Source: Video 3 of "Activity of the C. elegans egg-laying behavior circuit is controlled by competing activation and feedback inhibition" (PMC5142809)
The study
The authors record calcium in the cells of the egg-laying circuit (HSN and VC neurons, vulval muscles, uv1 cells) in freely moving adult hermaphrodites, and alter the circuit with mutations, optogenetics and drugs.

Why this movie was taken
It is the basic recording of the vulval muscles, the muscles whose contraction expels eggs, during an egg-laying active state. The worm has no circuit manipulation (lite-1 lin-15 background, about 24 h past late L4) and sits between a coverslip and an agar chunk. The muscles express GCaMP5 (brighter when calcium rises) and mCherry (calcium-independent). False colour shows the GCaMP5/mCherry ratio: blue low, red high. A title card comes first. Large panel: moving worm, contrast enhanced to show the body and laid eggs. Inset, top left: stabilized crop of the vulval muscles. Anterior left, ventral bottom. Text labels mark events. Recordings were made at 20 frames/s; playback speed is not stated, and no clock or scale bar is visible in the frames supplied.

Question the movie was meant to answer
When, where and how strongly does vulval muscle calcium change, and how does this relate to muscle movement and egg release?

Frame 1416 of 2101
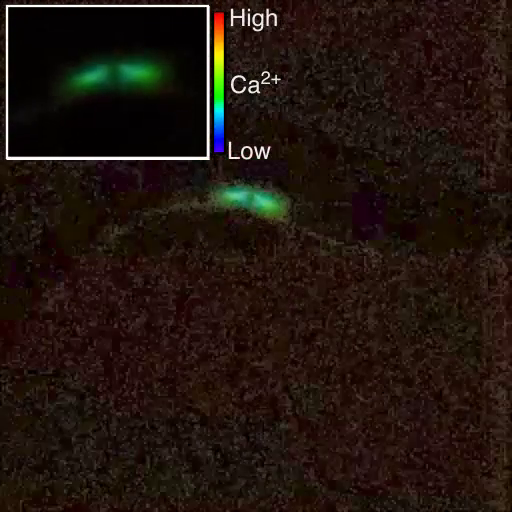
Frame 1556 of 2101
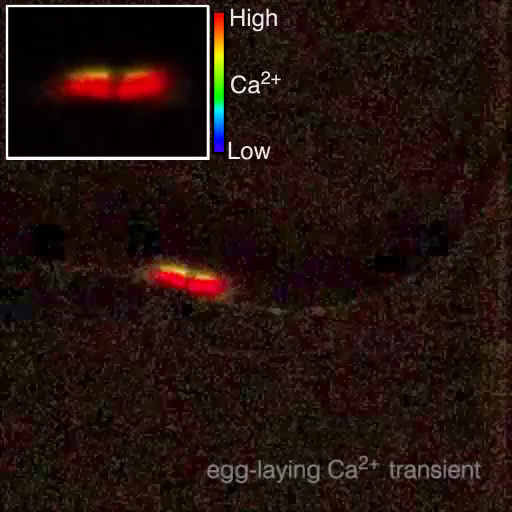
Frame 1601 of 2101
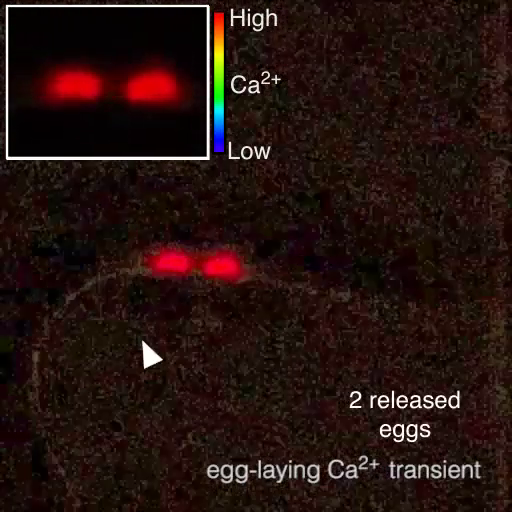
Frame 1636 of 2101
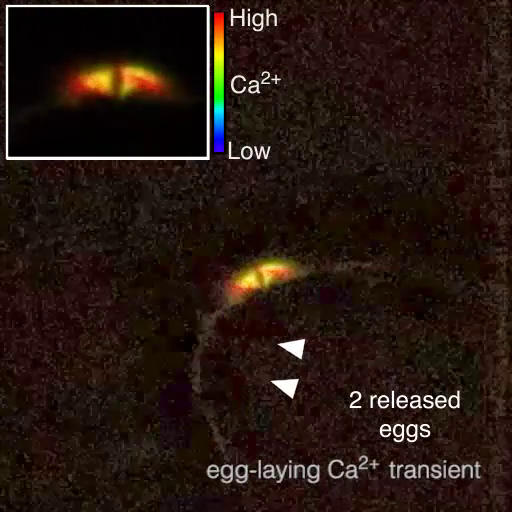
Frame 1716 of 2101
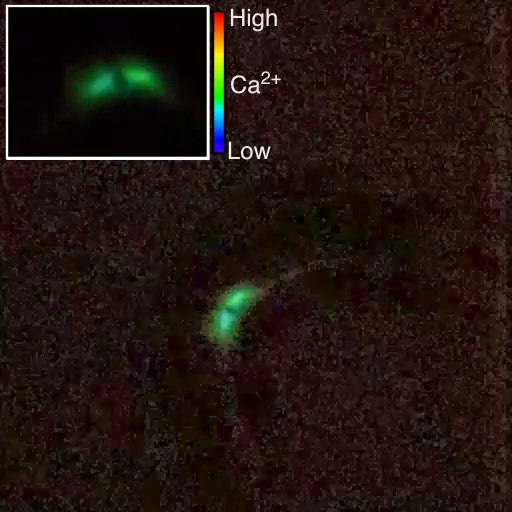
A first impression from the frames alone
Two mechanical openings ride on one sustained calcium rise, and only the second is productive. The groups part, narrow again, and then part more widely (1601) while the ratio stays saturated. The slit is shut by 1618, still saturated. New eggs are marked only around the second opening. A real force cycle may be hidden under the slow sensor. Otherwise, load from an egg or pressure from the arriving ventral bend may set the opening at constant calcium. A failed first stroke could also position or stretch an egg and so trigger the second. Older eggs below the vulva leave the egg count at the first opening uncertain.

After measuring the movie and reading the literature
Worm's egg-laying muscles part twice in one contraction
In one of three egg-laying contractions in one worm, the vulval muscles pulled apart, partly closed and pulled apart again, and the calcium colour dipped slightly in between, which looks more like two joined muscle pulses than movement under constant calcium; whether the first opening released an egg cannot be read from this movie.

What cannot be tested comes first. This file has no unclipped ratio, only every fourth frame was decoded, and the double opening occurs in 1 of 3 laying contractions of one worm. Cause and mechanism are therefore inferred.

The vulval muscles lie in two groups on either side of the slit, so parting of the groups shows the vulva being pulled open. In the third laying contraction they part twice: lobe separation is 70 px at 1577, 62 px at 1585-1589 and 77 px at 1601, and the gap is shut by 1613. Inset and large panel agree. The first and second laying contractions each open once.

The claim of steady calcium is weaker. The muscle core is clipped at red and cannot report. In less saturated dorsal pixels the displayed ratio drops at 1585, as the gap narrows, and recovers by 1597. The drop appears in both lobes, in the large panel and in three brightness bands, with no loss of sharpness, and is as large as the first step of the real declines in the other events. Three results go against it: the ventral rim shows no dip, most of the dip is in one decoded frame, and in the large panel closing of the gap in events 1 and 2 gives a smaller change of the same sign. I favour two partly fused pulses at about 55%. Egg load, pressure or body bend acting at constant calcium remains open, since my bend measurement failed.

Whether the first stroke was empty is undecided. The authors' arrows appear at 1601 and 1609, around the second opening, whereas in the other two events the first arrow comes at or just before the gap peak. That favours an empty first stroke. But dark patches, most simply earlier eggs, drift beneath the vulva from 1549 and lie under the slit during the first opening, so a new egg could be hidden there. An upright patch at 1605-1609 may be a fresh egg or a drifting one.

The source text and Figures 1-5 plus Figure 2-supplement 1 do not describe a double opening; the traces are too coarse and Figure 1I is an average. The nearest paper opened, PMC6363226, reports 29 egg releases within 51 full contractions, with egg release in about half, and two eggs in one transient. Empty contractions and paired eggs are therefore expected biology. What remains is one example of two strokes in one transient; that a failed first stroke triggers the second is untested.

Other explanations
1. Opening set by egg load, pressure or body bend at constant calcium (about 25%). For: the core stays at ceiling; by eye the body edge is more arched at 1601 than at 1577. Against: the dip. My body-bend tracing failed, so bend is untested.
2. Each opening released one egg (about 35%, compatible with the main explanation). For: two openings, two marked eggs; dark patches lie under the slit at 1573-1577. Against: those patches are present from 1549-1565 and drift posteriorly like older eggs; the first arrow comes about 20 frames after the first opening, but at or just before the gap peak in events 1 and 2. Event 2 shows two marked eggs with one opening, so the count does not force one egg per opening. An upright dark patch at 1605-1609 resembles fresh eggs at 1013 and 1229, but could be an older egg drifting in.
3. Tilt, focus or stabilisation artefact (about 10%). Against: the large panel agrees, inset angle changes little, sharpness is constant. Roll about the body axis is not excluded.
4. A failed first stroke triggers the second by stretch: 0 tests possible here, 1 event (about 5%).

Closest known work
PMC6363226 (opened) is nearest: in wild type all 29 egg releases fell within 51 full vm1+vm2 contractions, with egg release in about half of such events, and Fig 7 marks '2x' where two eggs were laid nearly simultaneously in one calcium transient. Same: full contractions without eggs, two eggs per transient. Left as new: one example of the muscles parting twice within a transient. PMC12633729 (opened): egg passage 50 ms on control plates and 250 ms on high sorbitol under HSN stimulation, so pressure matters to release; no double opening in the passages read. PMC5142809 (opened): source paper. Kopchock 2021 and Medrano & Collins 2023, cited in PMC12633729, are likely places for related data; my searches did not find them and they were not read.

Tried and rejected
Kymograph of dark patches below the ventral edge: shows new eggs in events 1 and 2, ambiguous in event 3 because older eggs were drifting past. Ridge tracing for body-bend angle: jumped between frames, discarded. Automatic uv1 spread: dominated by brightness thresholding, discarded. VC crops: no readable double displacement at every-seventh-frame sampling. Defocus as cause of the dip: sharpness unchanged, rejected.

